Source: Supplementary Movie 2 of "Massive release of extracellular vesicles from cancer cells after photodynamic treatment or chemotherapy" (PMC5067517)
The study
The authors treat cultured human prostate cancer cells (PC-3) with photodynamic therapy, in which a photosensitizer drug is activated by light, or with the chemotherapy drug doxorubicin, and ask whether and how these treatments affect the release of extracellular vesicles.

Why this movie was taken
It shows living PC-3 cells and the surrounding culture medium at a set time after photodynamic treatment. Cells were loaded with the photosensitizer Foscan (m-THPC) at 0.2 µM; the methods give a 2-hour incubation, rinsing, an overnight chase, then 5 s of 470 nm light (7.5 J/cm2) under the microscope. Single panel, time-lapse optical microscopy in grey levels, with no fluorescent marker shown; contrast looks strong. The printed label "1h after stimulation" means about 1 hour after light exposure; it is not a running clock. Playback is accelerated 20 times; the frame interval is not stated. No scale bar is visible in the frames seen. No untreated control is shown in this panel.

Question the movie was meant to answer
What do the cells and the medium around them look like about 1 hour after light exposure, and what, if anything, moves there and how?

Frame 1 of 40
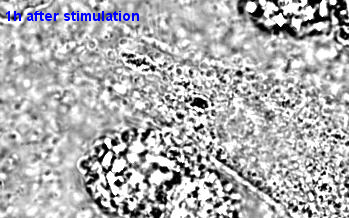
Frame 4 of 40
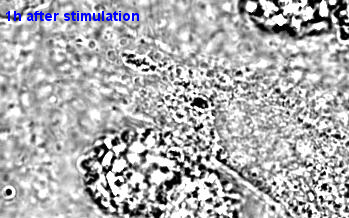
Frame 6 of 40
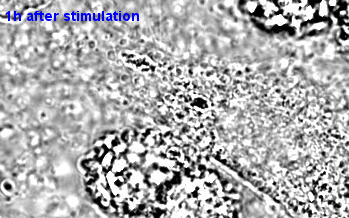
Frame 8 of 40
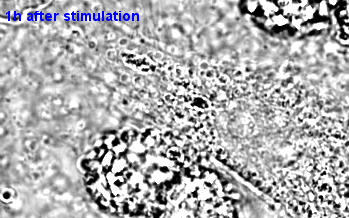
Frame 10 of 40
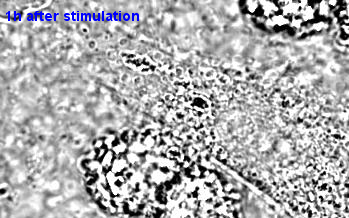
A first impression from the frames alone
One held vesicle turns from a grey-centred ring into a nearly black body without moving or clearly changing size. Seen: the centre is grey in frames 1-5, darker by about frames 11-15, nearly black by frames 21-25, and stays so to frame 40, at a constant position and similar rim size. The ring above the process mostly keeps its grey centre until the end, so uniform focus drift is a poor explanation. Inference: the body slowly sinks or rises, or its refractive index changes through water loss, condensation, acid-compartment collapse or lipid accumulation. A vesicle whose contents change after photo-oxidation of its membrane would be a single-vesicle readout of membrane leakiness. The steady one-way trend differs from the reversible flicker of the other held rings.

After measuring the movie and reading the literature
One stuck vesicle darkens steadily for 40 seconds
One vesicle held near a cancer cell, about an hour after light treatment, turns in about 40 seconds from a ring with a pale centre into a black spot, most likely because its height relative to the microscope's focus changed, although a loss of water would fit the images equally well.

The test that would decide this, a z-stack or quantitative phase series, does not exist for this movie, and there is no untreated control. What is established is one body, in one movie.

That body, held beyond the tip of a spread PC-3 cell about an hour after photodynamic treatment, truly darkens. Its centre falls from 159 to 35 grey levels in about 40 s without lateral motion beyond half a pixel. After correction for its surround the trend is rho -0.90, whereas none of 3,000 spots in the medium went below -0.67. Supplementary Figure 2 prints both states unremarked.

Is this private to the vesicle? Only partly. None of 8 neighbouring bodies darkens as strongly and rings A and C not at all, but 6 of 8 trend darker, two beyond the 1% null. Fine detail in the spread cell and in the process tip also declines steadily (rho -0.98 and -0.95), as a slow focus drift or gradual rearrangement would produce. I had first read the flat total contrast as excluding focus drift; that was too strong.

The form of the change limits the mechanism. The centre swings from bright to black while the rim keeps its height. A rising refractive index at fixed size and height fits poorly. An unchanged transparent sphere shifted about 1-1.5 µm along the optical axis reproduces the sequence, with R2 0.96. A vesicle losing half its volume as water, solids retained, does slightly better (0.97; the coarser fit also leaned this way). The rim also narrows by 0.3 px (interval -0.5 to -0.2), opposite to the widening the height model predicts and to that of three neighbours. These count against my preferred reading. I still favour height or focus change, about 60%, because loosely held vesicles readily move by a micron, the scene shows focus-like change, and the fit difference is smaller than the error of an idealised optical model. Water loss gets about 25%; nothing here tests membrane leakiness or any link to the light.

It did not repeat in a testable way: Movie 1 defeated two detectors. The paper's text does not mention it, nor do Supplementary Figures 1 and 3. Osmotic shrinkage of single vesicles is known from macrophage macropinosomes (PMC9203271), and bright-field dependence on height is standard (PMC6065389). Only the setting would be new.

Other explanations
1. Water loss at fixed height with solids retained (about 25%): radius about 1.1 to 0.85 µm, volume roughly halved; R2 0.968-0.971 with equal weights, ahead of z-only in most of 24 resamplings by 0 to 0.013 (one was -0.002). For: rim narrows by 0.3 px, interval excluding zero, while 3 neighbours widen. Against: the apparent rim radius also depends on focus, the scene drifts in focus-like fashion, and the small fit advantage is within model error. Tests needed: z-stack, phase imaging; not possible here.
2. Refractive index rises at constant size and height, including lipid or condensation (about 7%). R2 0.92-0.93, the lowest or near-lowest family; rim stays near +31 to +51 while the centre goes from +4 to -147, so one scale factor does not fit.
3. Shared focus drift alone: included in the 60% above as a contributor; not excluded, because of the falling fine detail. Alone it does not explain why A and C keep their centres and their rims move the other way, unless they lie at other heights.
4. A second vesicle settling on the ring, or fluctuation of the crowded medium (about 8%): frame 5 flickers bright, but none of 3,000 medium spots gave such a trend.

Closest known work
PMC9203271 (opened at passages) is nearest to the biological reading: macropinosomes shrink by ion and water efflux while their dextran concentrates. Same: one vesicle becoming smaller and denser. Different: macrophages, fluorescent cargo, images 5 and 15 min after stimulation, no photodynamic treatment. Left as new, only if height change is ruled out: such a change in 40 s in 1 vesicle after photodynamic treatment. PMC6065389 (opened at passages) is nearest to the optical reading: bright-field intensity as a function of height; used for segmentation. PMC5067517 (source, opened): prints both states, no mention. PMC8323123 (abstract only): chlorin e6 and light open transient pores in giant vesicles within minutes; synthetic. PMC5111559 (abstract only): phase-contrast fluctuations of vesicles after photodamage; motility, not a one-way change.

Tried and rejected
My earlier statement that global focus drift is excluded is withdrawn: total contrast is flat but the more sensitive fine-detail ratio falls. The claim that neighbours show no trend is narrowed: 6 of 8 are weakly negative. Movie 1 counts (63 darker, 59 lighter before light; 87 and 58 after) reflect granules crossing fixed points. In this movie 5 of 149 dark bodies darkened and 4 lightened by over 50 levels, with duplicates and moving bodies among them, so this is only a rough count. A ring-to-disc detector fired on granules and the printed label (38 forward, 24 backward). A darkness-seeking centre search hid the bright centre. The coarse fit gave a static R2 of 0.90 and was replaced by one-parameter families. A free particle at lower left gave no height calibration.

